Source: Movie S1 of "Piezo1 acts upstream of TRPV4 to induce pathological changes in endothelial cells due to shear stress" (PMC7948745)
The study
The authors use cultured human umbilical vein endothelial cells (HUVECs) and transfected HEK293T cells to study how two calcium-permeable ion channels, Piezo1 and TRPV4, take part in endothelial responses to fluid shear stress. They use drugs that open or block each channel.

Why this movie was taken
It compares live HUVEC monolayers given the Piezo1 agonist Yoda1 (10 µM) without or with the TRPV4 blocker HC067047 (HC067; 5 µM in the matching figure legend). Imaging is label-free DIC, so there are no fluorescent markers; grey relief shows cell shape and surface texture. Two panels are side by side: left, no blocker; right, HC067 present from the start. The word "Yoda1" is absent in the first frame and printed on both panels by the last; the exact time of addition is not stated. The clock in the left panel runs from 00:00 to 21:01, apparently min:s. The left panel has a scale bar with no printed value (10 µm in the matching figure; not confirmed for the movie).

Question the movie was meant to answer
What, if anything, happens to the cells and the monolayer after Yoda1 is added, and does it differ when HC067 is present?

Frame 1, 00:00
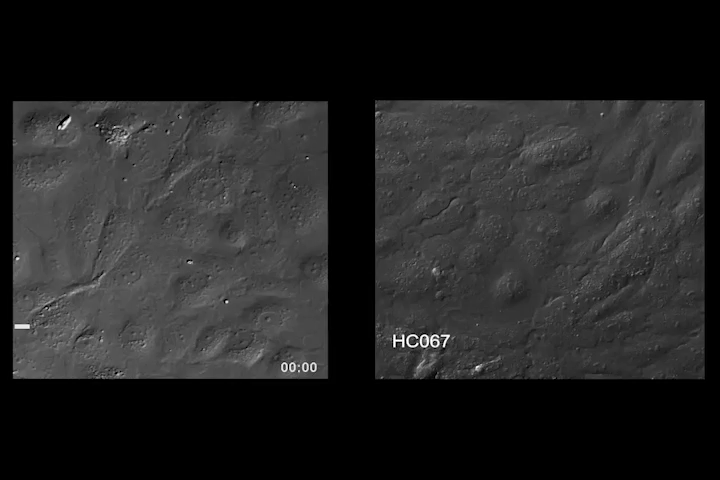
These human umbilical vein endothelial cells form a thin barrier, as they would lining a vessel. VE-cadherin junctions join neighbours, and the actomyosin behind them can hold the sheet together or, if it contracts too strongly, pull it apart. Piezo1 is a membrane channel that opens when flow or stretch tenses the bilayer and lets in calcium; Yoda1 favours its opening without flow. In other cells, Piezo1 calcium entry can activate phospholipase A2, whose lipid products open TRPV4 and prolong the calcium rise. Sustained calcium can drive myosin contraction and junction disassembly, so blocking TRPV4 with HC067 asks whether any response to Yoda1 needs that second channel.

Both monolayers now look confluent and at rest, before any Yoda1 label. Without blocker, the cells lie flat: nuclei with distinct nucleoli sit among granular organelles, and smooth, thin cytoplasm reaches the neighbours with no clear gaps. The raised, branching ridges are probably cell margins that meet or overlap, or folds under tension, rather than openings. The HC067 cells are also continuous, with somewhat more domed bodies and one sinuous border, so TRPV4 block has not visibly broken the sheet. DIC shows shape and relief, not calcium or junction proteins, and these are different fields, so each is best compared with its own start.

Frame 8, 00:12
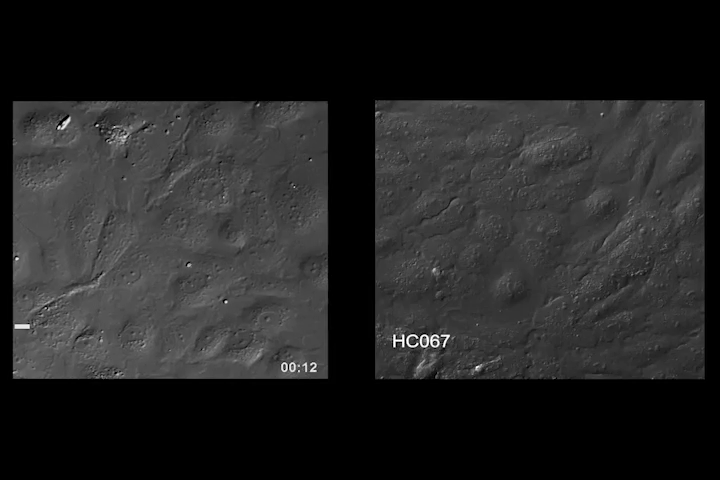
The HC067 cells stay at rest over these 12 seconds: domed bodies, granules and the sinuous border keep their places, so pull and adhesion look balanced there. Without blocker, most cells are also nearly still, with nuclei, nucleoli, organelle clusters and the long ridge unmoved. One site already differs. Where several margins meet beside a raised fold, a small, smooth, faintly outlined patch grows slightly, and the cells around it shift by roughly 0.4 µm if the scale bar is 10 µm, two to three times the shift of quiet parts of the same sheet.

No Yoda1 label is printed yet, so this contact may have been weak, or already yielding, before the drug. Alternatively, the drug may have reached the cells a little before the label appears. The baseline is too short to tell, and DIC cannot show whether calcium is steady. The patch is therefore poor evidence for a drug effect by timing alone; a speeding-up there, or retraction elsewhere, would be more telling.

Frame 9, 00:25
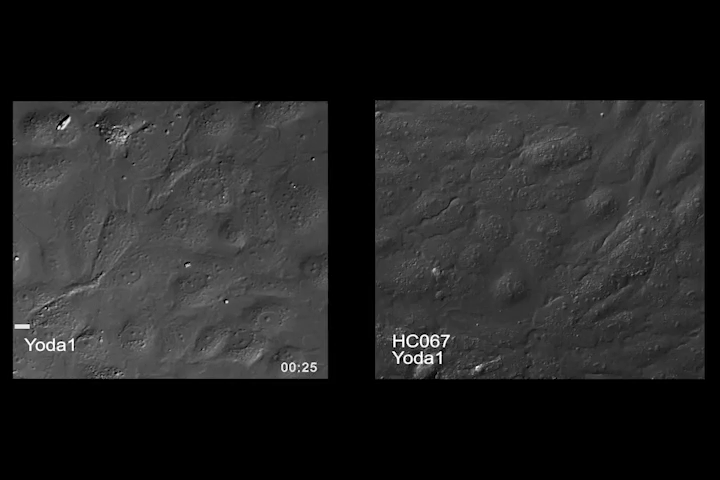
Without blocker, the endothelial sheet begins to part at its weak site just as the Yoda1 label appears, between 00:12 and 00:25. The tip of the raised fold pulls away from the margin below it, a dark, ragged edge separates from the fold's beaded rim, and fine lines span the space between them. This site was already shifting slightly, but the cells around it now move roughly half as fast again. Elsewhere in this sheet nuclei, nucleoli and ridges look the same, and the HC067 cells match their baseline.

Yoda1 lowers the tension Piezo1 needs to open, so a contact that is already loaded may be where extra pull shows first. Myosin activation within seconds of a calcium rise is possible, but neither is seen here. The fluid disturbance of adding drug, or drug arriving before the label, could also contribute. HC067 targets TRPV4, so early Piezo1 entry would be expected in both sheets. If TRPV4 sustains the signal, the difference between them should grow with time.

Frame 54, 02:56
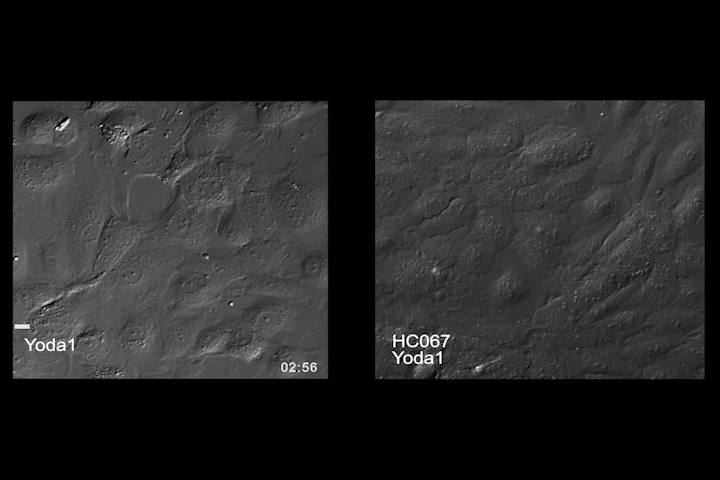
Without blocker, the endothelial sheet comes apart at several places within about two and a half minutes of the Yoda1 label. The first site is an obvious smooth, organelle-free space by 00:37, where the fold and the margins around it draw back and leave a raised, curved rim. It enlarges fastest before about 02:06 and is still enlarging. This is probably an intercellular gap, although DIC cannot exclude very thin cytoplasm across it. Beyond the granular-nucleus cell next to it, a second smooth oval sharpens from about 01:16, with fine parallel lines beside it. At the edge of the field, a cluster of tall cells pulls its margin back nearly 3 µm if the scale bar is 10 µm. The long ridge also breaks into two pieces from about 02:19.

Bowed rims and broken ridges fit rising pull across the sheet. Myosin contraction, junction loosening or both could explain this: in other human endothelium, Yoda1 makes cells internalise VE-cadherin (PMC6600969). Most nuclei stay put, so margins retract more than cell bodies move. The HC067 cells shift about a third as much on average and open no space, consistent with TRPV4 helping to drive the separation, in one field each.

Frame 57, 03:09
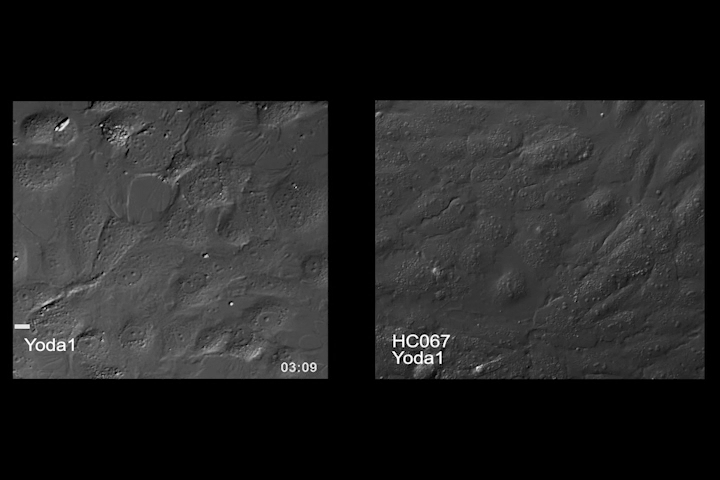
Without blocker, the endothelial cells still widen the probable gap over these 13 seconds, by a few percent of its area. Its rim stays raised and bowed and creeps outward, while neighbouring nuclei and granular organelles keep their places. The fast opening has therefore slowed but not stopped, and nothing reseals. Pull along the rim probably still exceeds what the surrounding adhesions can hold, though by a smaller margin than before. The other yielding places, the smooth oval beyond the granular-nucleus cell and the split in the long ridge, look the same over so short a time.

The HC067 cells stay still. The sinuous border is no wider and the domed bodies are no rounder, so their junctions still bear whatever tension Yoda1 has produced. Slow continued retraction in one sheet beside stillness in the other fits a signal that is sustained without the blocker, although calcium itself is not measured.

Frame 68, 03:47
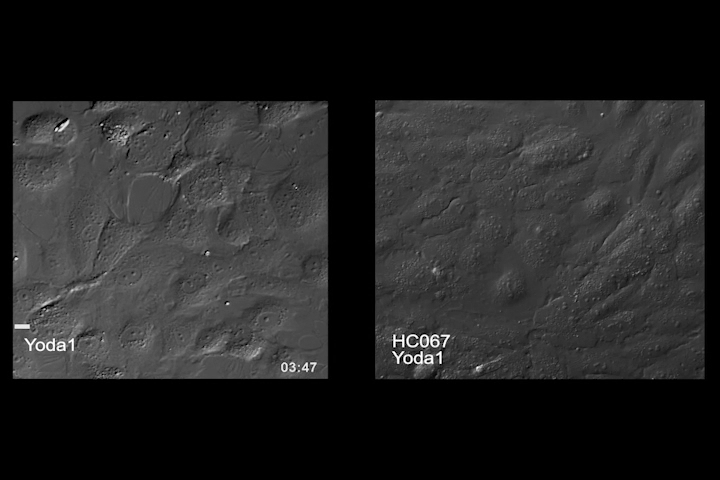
Without blocker, the endothelial cells keep retracting over these 38 seconds, more slowly at the first probable gap and more clearly elsewhere. That gap gains roughly 5% in area; at its lower edge faint arched flaps, probably thin cytoplasm still stuck to the substrate, fade as the margin draws in. Toward the brightly granular cell, a second smooth oval patch gains an outline. Beyond the granular-nucleus cell, the other smooth space spreads sideways as the close-set lines beside it thin out, leaving one fine line across its floor. The two halves of the broken long ridge are now distinctly apart.

Fine straight lines also cross the first gap's floor. They may be retraction fibres, membrane threads left at adhesion sites as an edge pulls back, although folds in a very thin remaining sheet would look similar. If they are fibres, substrate attachments are resisting the pull and would help explain the slowing. Rims neither relax nor send protrusions inward, so contraction is probably sustained. With TRPV4 blocked, the HC067 cells keep their borders and body shapes, so the difference between the sheets widens.

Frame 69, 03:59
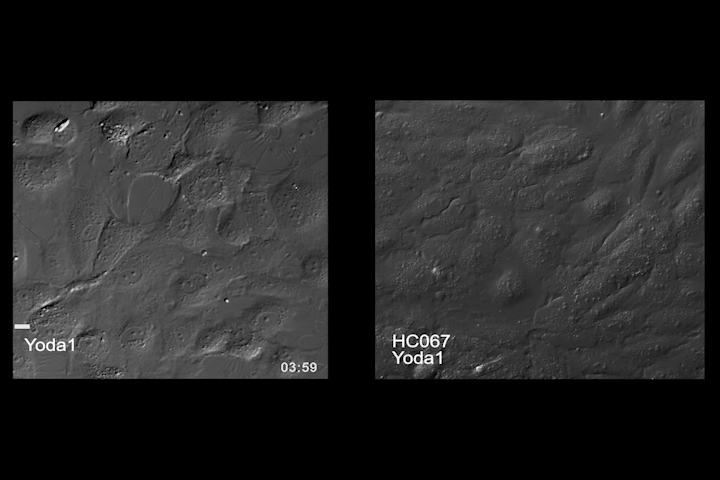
With TRPV4 blocked, the HC067 cells still hold together. Along the sinuous border the two margins keep the same course and end points, and its dark edge looks only marginally bolder. A slight focus shift could cause that, so I do not count it as separation. The nearby domed bodies and granular organelles also keep their places. This border was already present before Yoda1, so its persistence is not a drug response. If it is a weak contact, its failure to open suggests that tension here has stayed below what the junctions and substrate adhesions can bear.

Without blocker, the cells keep the probable gap open, and it grows by no more than a percent or two over these 12 seconds. The other smooth spaces hold too. Adhesions are probably giving way gradually, so the opening is approaching a balance between pull and grip rather than having reached one; contraction and calcium remain unmeasured here.

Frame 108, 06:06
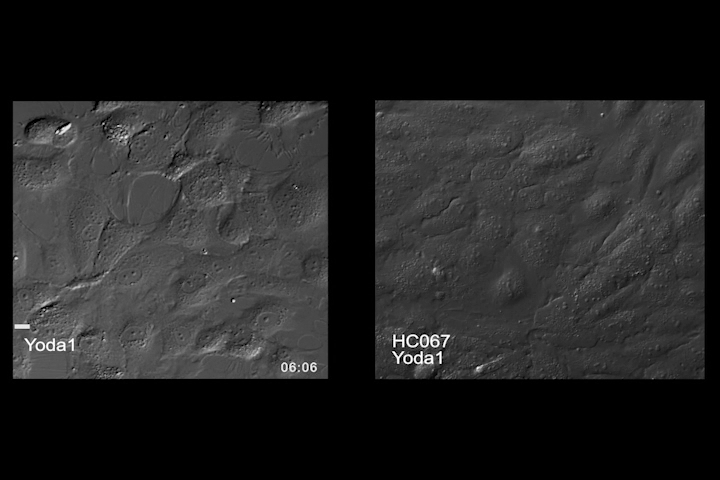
Without blocker, the endothelial sheet now opens or thins at many places. The first probable gap gains a further 6% or so, its rim rounding and its floor lines standing out. Beyond the granular-nucleus cell, the second smooth space becomes two-lobed, and by about 04:50 the cell bordering it shows a scalloped, spiky margin, probably retraction fibres pulled out where adhesions hold. Across the broken long ridge, folds flatten into a smooth space by about 04:37, crossed by straight parallel lines. The oval patch near the brightly granular cell is better outlined. Beside that cell, a domed cell starts drawing in: its outer margin retreats about 3 µm if the scale bar is 10 µm, leaving a bare-looking strip with fine radiating lines.

Pull is therefore not confined to one weak contact; different margins yield at different times, as expected of shared contraction loading unequal adhesions. Any of these spaces could still hold very thin cytoplasm. The HC067 cells stay joined: a few borders look crisper, but no smooth space opens between them, which strengthens the contrast between these two fields.

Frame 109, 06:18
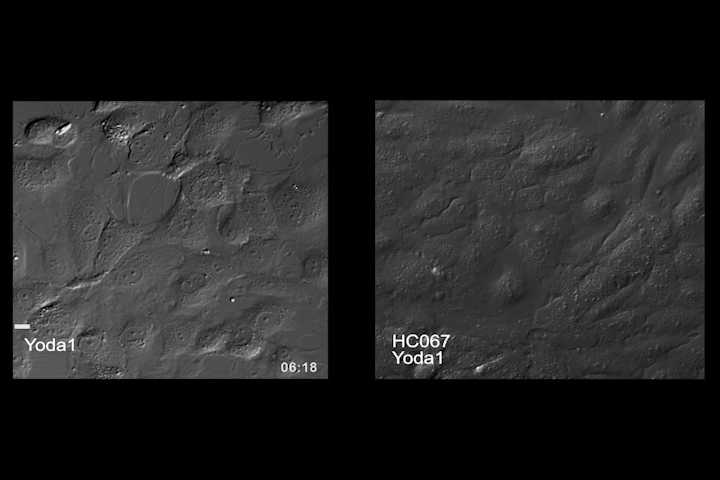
Neither endothelial sheet visibly changes over these 12 seconds. With TRPV4 blocked, the HC067 cells keep the sinuous border on the same course, with the same end points and no smooth floor showing between its margins. Neighbouring nuclei and granules also keep their spacing. This border may be an overlap of two thin cell edges rather than a butt-ended contact. If so, the cells could slide a little without exposing the substrate, so an unopened border does not by itself prove that tension is absent.

Without blocker, the cells keep the first probable gap open with its rim bowed, and the smooth oval patch, the two-lobed space and the spiky margin beside it do not clearly grow. Retraction has become slow enough to need minutes, not seconds, to show. That fits gradual yielding of adhesions under sustained pull better than a sudden new contraction, though calcium and myosin activity remain unmeasured.

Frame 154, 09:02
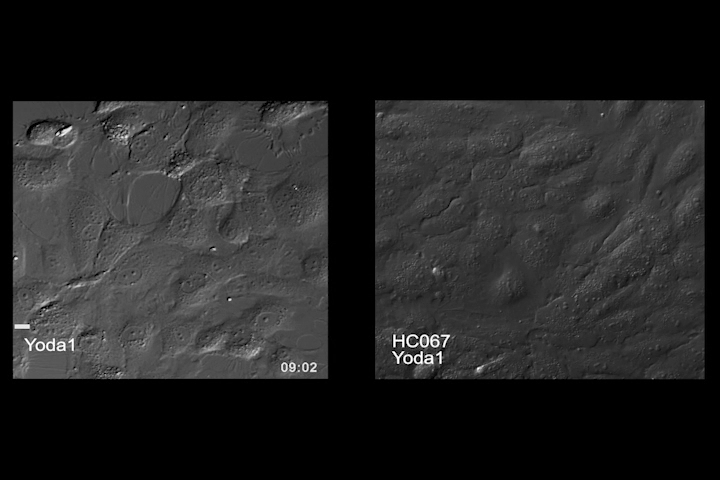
Without blocker, one cell keeps contracting clearly while the rest of the sheet settles. The domed cell beside the brightly granular one pulls its outer margin in by about another 3 µm if the scale bar is 10 µm. Its edge becomes steep and sharply shaded, and fine lines radiate across the smooth strip it has left, probably retraction fibres. The first probable gap adds a last few percent and stops growing at about 07:20. At its upper corner the long raised fold shortens into a crumpled, beaded patch, as if cytoplasm bunches while an edge draws in, or membrane ruffles locally. Beyond the granular-nucleus cell, the spiky margin stands out more while the two-lobed space beside it holds.

Tension is probably still present, since no rim reseals, but most adhesions now hold it. Most nuclei keep position, which argues against whole-sheet collapse. With TRPV4 blocked, the HC067 cells show no new opening and the sinuous border stays closed. One domed cell becomes slightly more pointed on one side, without parting from its neighbours, so this sheet is not perfectly inert.

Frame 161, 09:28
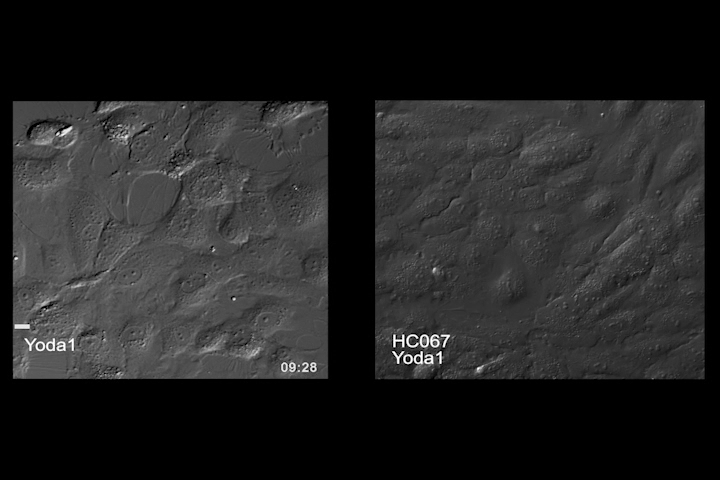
Neither endothelial sheet visibly changes shape over these 26 seconds. With TRPV4 blocked, the HC067 cells stay spread and joined. The domed cell near the middle of the field neither rounds up nor draws in, and the granular cells beside it keep their margins. The smooth zone around the dome is probably its own thin outer cytoplasm: it shades gradually into the cell body, has no sharp, bowed rim like the one around the probable gap in the other sheet, and does not widen. A tall cell centre therefore does not by itself indicate contraction here.

Without blocker, the cells keep the first probable gap open, with its rim and floor lines in place, and the crumpled patch and the spiky margin hold. The domed cell beside the brightly granular one was drawing in slowly; at that pace it would move well under a micrometre in half a minute, so its apparent stillness does not show that contraction has ended. Elsewhere, margins that neither retreat nor reseal fit tension held by the remaining adhesions, though slow junction recovery could also leave a gap open after contraction has eased.

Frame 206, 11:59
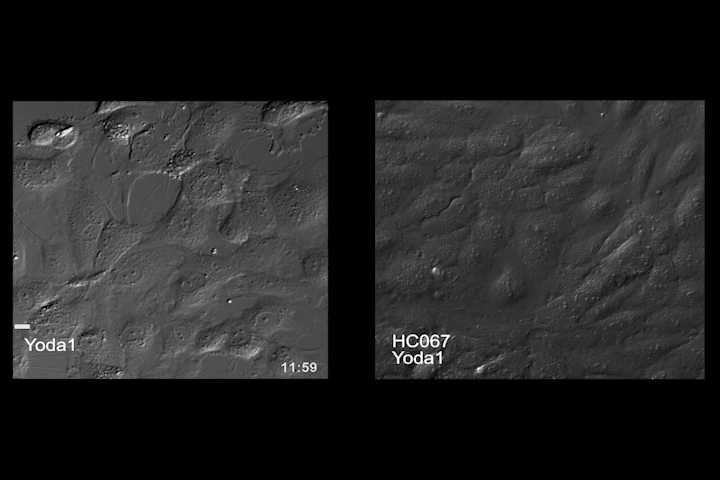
Without blocker, the domed cell beside the brightly granular one is still drawing in, its outer edge retreating about 2 µm over these two and a half minutes if the scale bar is 10 µm. Its body is now compact and steep-sided, so contraction outlasts the fast opening of the sheet by many minutes in at least this cell. At the first probable gap's upper corner, the raised fold becomes beaded and the crumpled patch turns into a cluster of rounded grains, as if a thin edge has let go and its cytoplasm and membrane have bunched up. Small blebs or vesicles are possible too; DIC cannot tell these apart.

The first gap no longer changes size, and the two-lobed space and its spiky neighbour hold their outlines, so remaining adhesions probably carry the load there. Averaged over the whole field, the cells now move no more than those with HC067. Most nuclei stay in place.

With TRPV4 blocked, the HC067 cells keep the sinuous border closed and the domed cell spread, and no smooth space opens. Nearly twelve minutes in, a merely delayed response looks less likely, within this one field.

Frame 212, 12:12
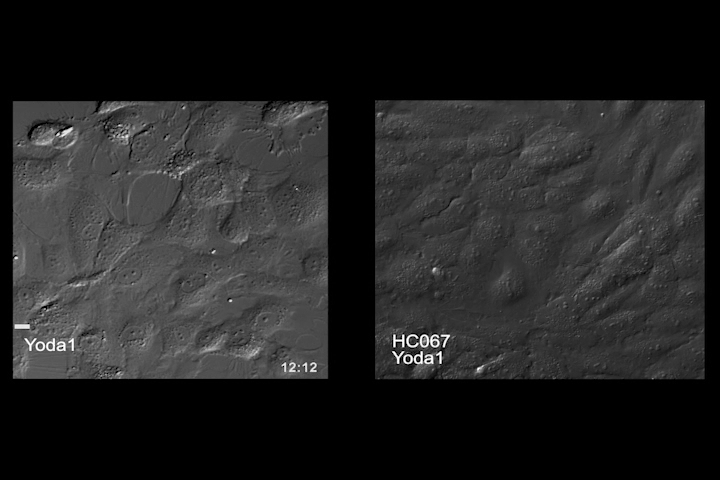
Neither endothelial sheet visibly changes shape over these 13 seconds. Without blocker, the cells keep the first probable gap open with its rim bowed, and the compact granular cluster at its upper corner and the curved outline near the top of the sheet stay as they were. Below and to the right of that gap, the cells remain flat, with nuclei, nucleoli and arched folds in place. The tiny bright bodies there shift slightly, but their neighbours do not, so they are probably loose particles or vesicles rather than signs of contraction.

The response therefore remains uneven across one sheet. Yoda1 presumably reaches all these cells, so local differences in junction strength, substrate grip or channel activity probably decide which contacts part; DIC cannot separate these. With TRPV4 blocked, the HC067 cells keep their sinuous border closed and their bodies spread, so the contrast neither grows nor shrinks.

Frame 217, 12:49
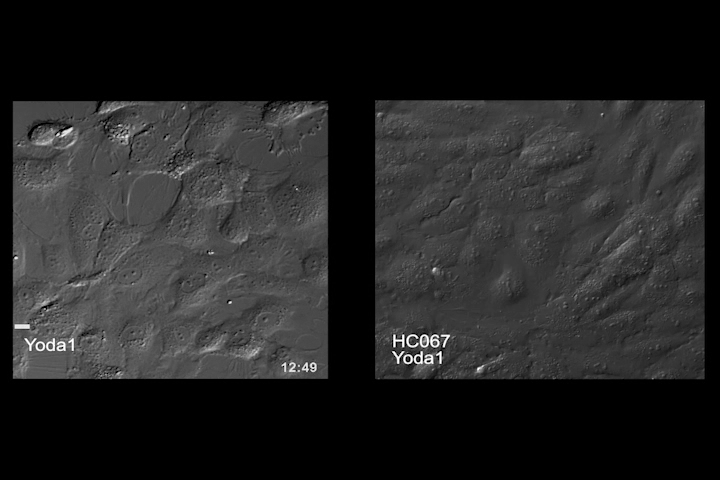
Neither endothelial sheet visibly changes shape over these 37 seconds. With TRPV4 blocked, the HC067 cells stay spread: the domed cell and the granular cell beside it keep their outlines, and their granules hold nearly the same spacing. A cell contracting strongly would be expected to draw its granules inward and steepen its sides, so these cells are probably under little net contraction. Weaker, balanced tension would not show, and Piezo1 may still be letting calcium in.

Without blocker, the cells keep the first probable gap open with its rim bowed, and the granular cluster at its corner and the spiky margin near the top of the sheet hold their positions. The plateau continues, with no sign of edges spreading back to reseal.

One caution applies to the contrast: the HC067 cells looked more domed from the start, so differences in packing or adhesion between the fields could also contribute to their resistance.

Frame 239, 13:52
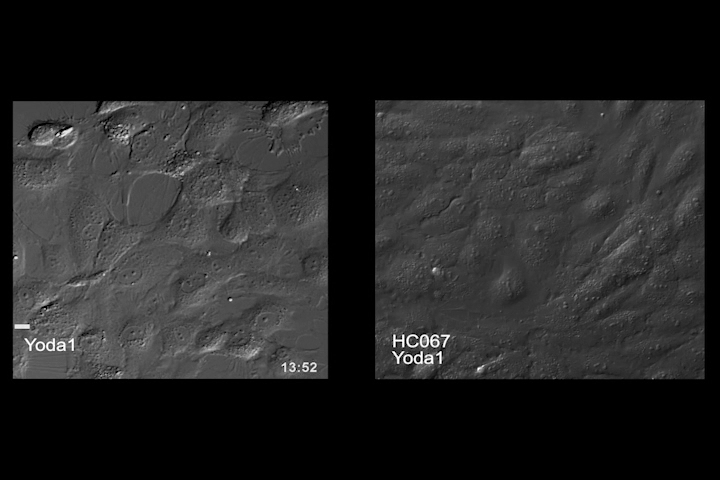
Neither endothelial sheet clearly changes shape over this minute. With TRPV4 blocked, the HC067 cells stay joined. The domed cell's granules soften slightly while its outline and its spacing from neighbours hold, which fits a small focus drift better than rounding. The elongated cells beside it also keep their ridges and granules in place, and the sinuous border stays closed.

Without blocker, the cells keep the first probable gap open. Its right rim looks a little less heavily shadowed, but its course is the same, so I do not read this as relaxation or resealing. The granular cluster at its corner and the spiky margin near the top of the sheet stay put.

In other work, Yoda1 slows Piezo1 inactivation as well as easing its opening, so continued drug exposure could keep some calcium entering and discourage repair. That is a guess here: the absence of inward-spreading edges would also fit junctions that simply reassemble slowly.

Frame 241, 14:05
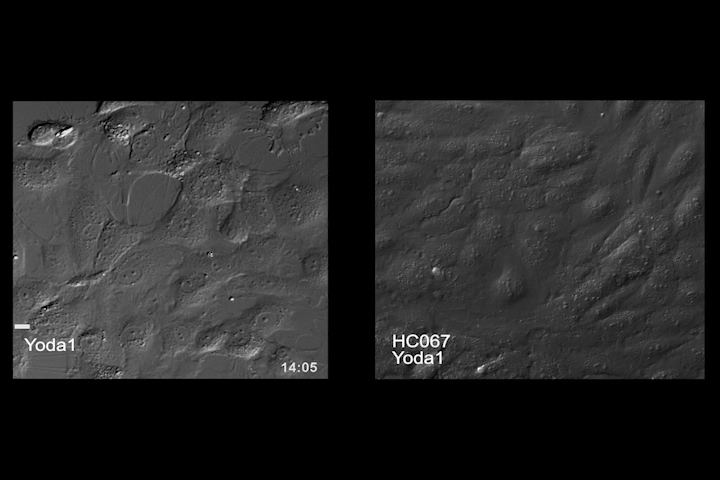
Neither endothelial sheet visibly changes shape over these 13 seconds. With TRPV4 blocked, the HC067 cells stay spread and joined: the domed cell and its neighbours keep the same granules in the same arrangement, and the sinuous border remains closed. The slight change in shading over the dome is no larger than the focus drift seen before, so it does not indicate contraction or relaxation.

Without blocker, the cells keep the first probable gap open, with its rim bowed and no edge spreading back. The two-lobed space and its spiky margin also hold, and the compact domed cell beside the brightly granular one stays drawn in.

Between these retracted places, most cells still lie flat with distinct nuclei and nucleoli, and show no widespread swelling or blebbing; grains at the first gap's corner are the only bleb-like bodies that stand out. That favours retraction or junction loosening at several margins over cells dying from calcium overload, although DIC does not test viability directly. The contrast between the two fields is unchanged.

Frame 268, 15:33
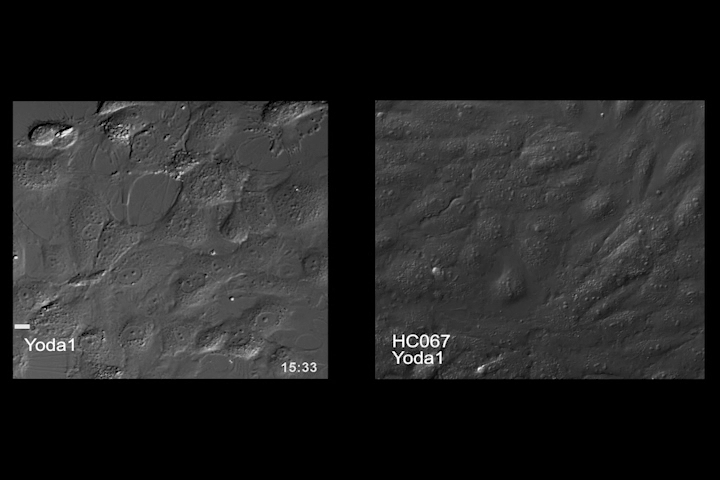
Neither endothelial sheet clearly changes shape over these 88 seconds. Without blocker, the cells keep the first probable gap open, with its rim on the same course and no edge spreading inward. The fine lines across its floor look crisper at the end, while the granular cluster and spiky margin beyond it look softer. These changes appear together, mostly at the last moment, so they fit a small focus shift better than adhesions letting go or cells relaxing. If focus moved toward the substrate, the floor lines lie low, which suits retraction fibres, though it does not exclude folds in a very thin remaining sheet.

With TRPV4 blocked, the HC067 cells stay joined. The two elongated cells keep their length, their separation and their granule positions, and the shading between them flickers without widening. They are therefore neither shortening nor pulling apart. Calcium entry through Piezo1 could still be occurring, but any pull it produces here remains too weak, or too well resisted, to move these cells.

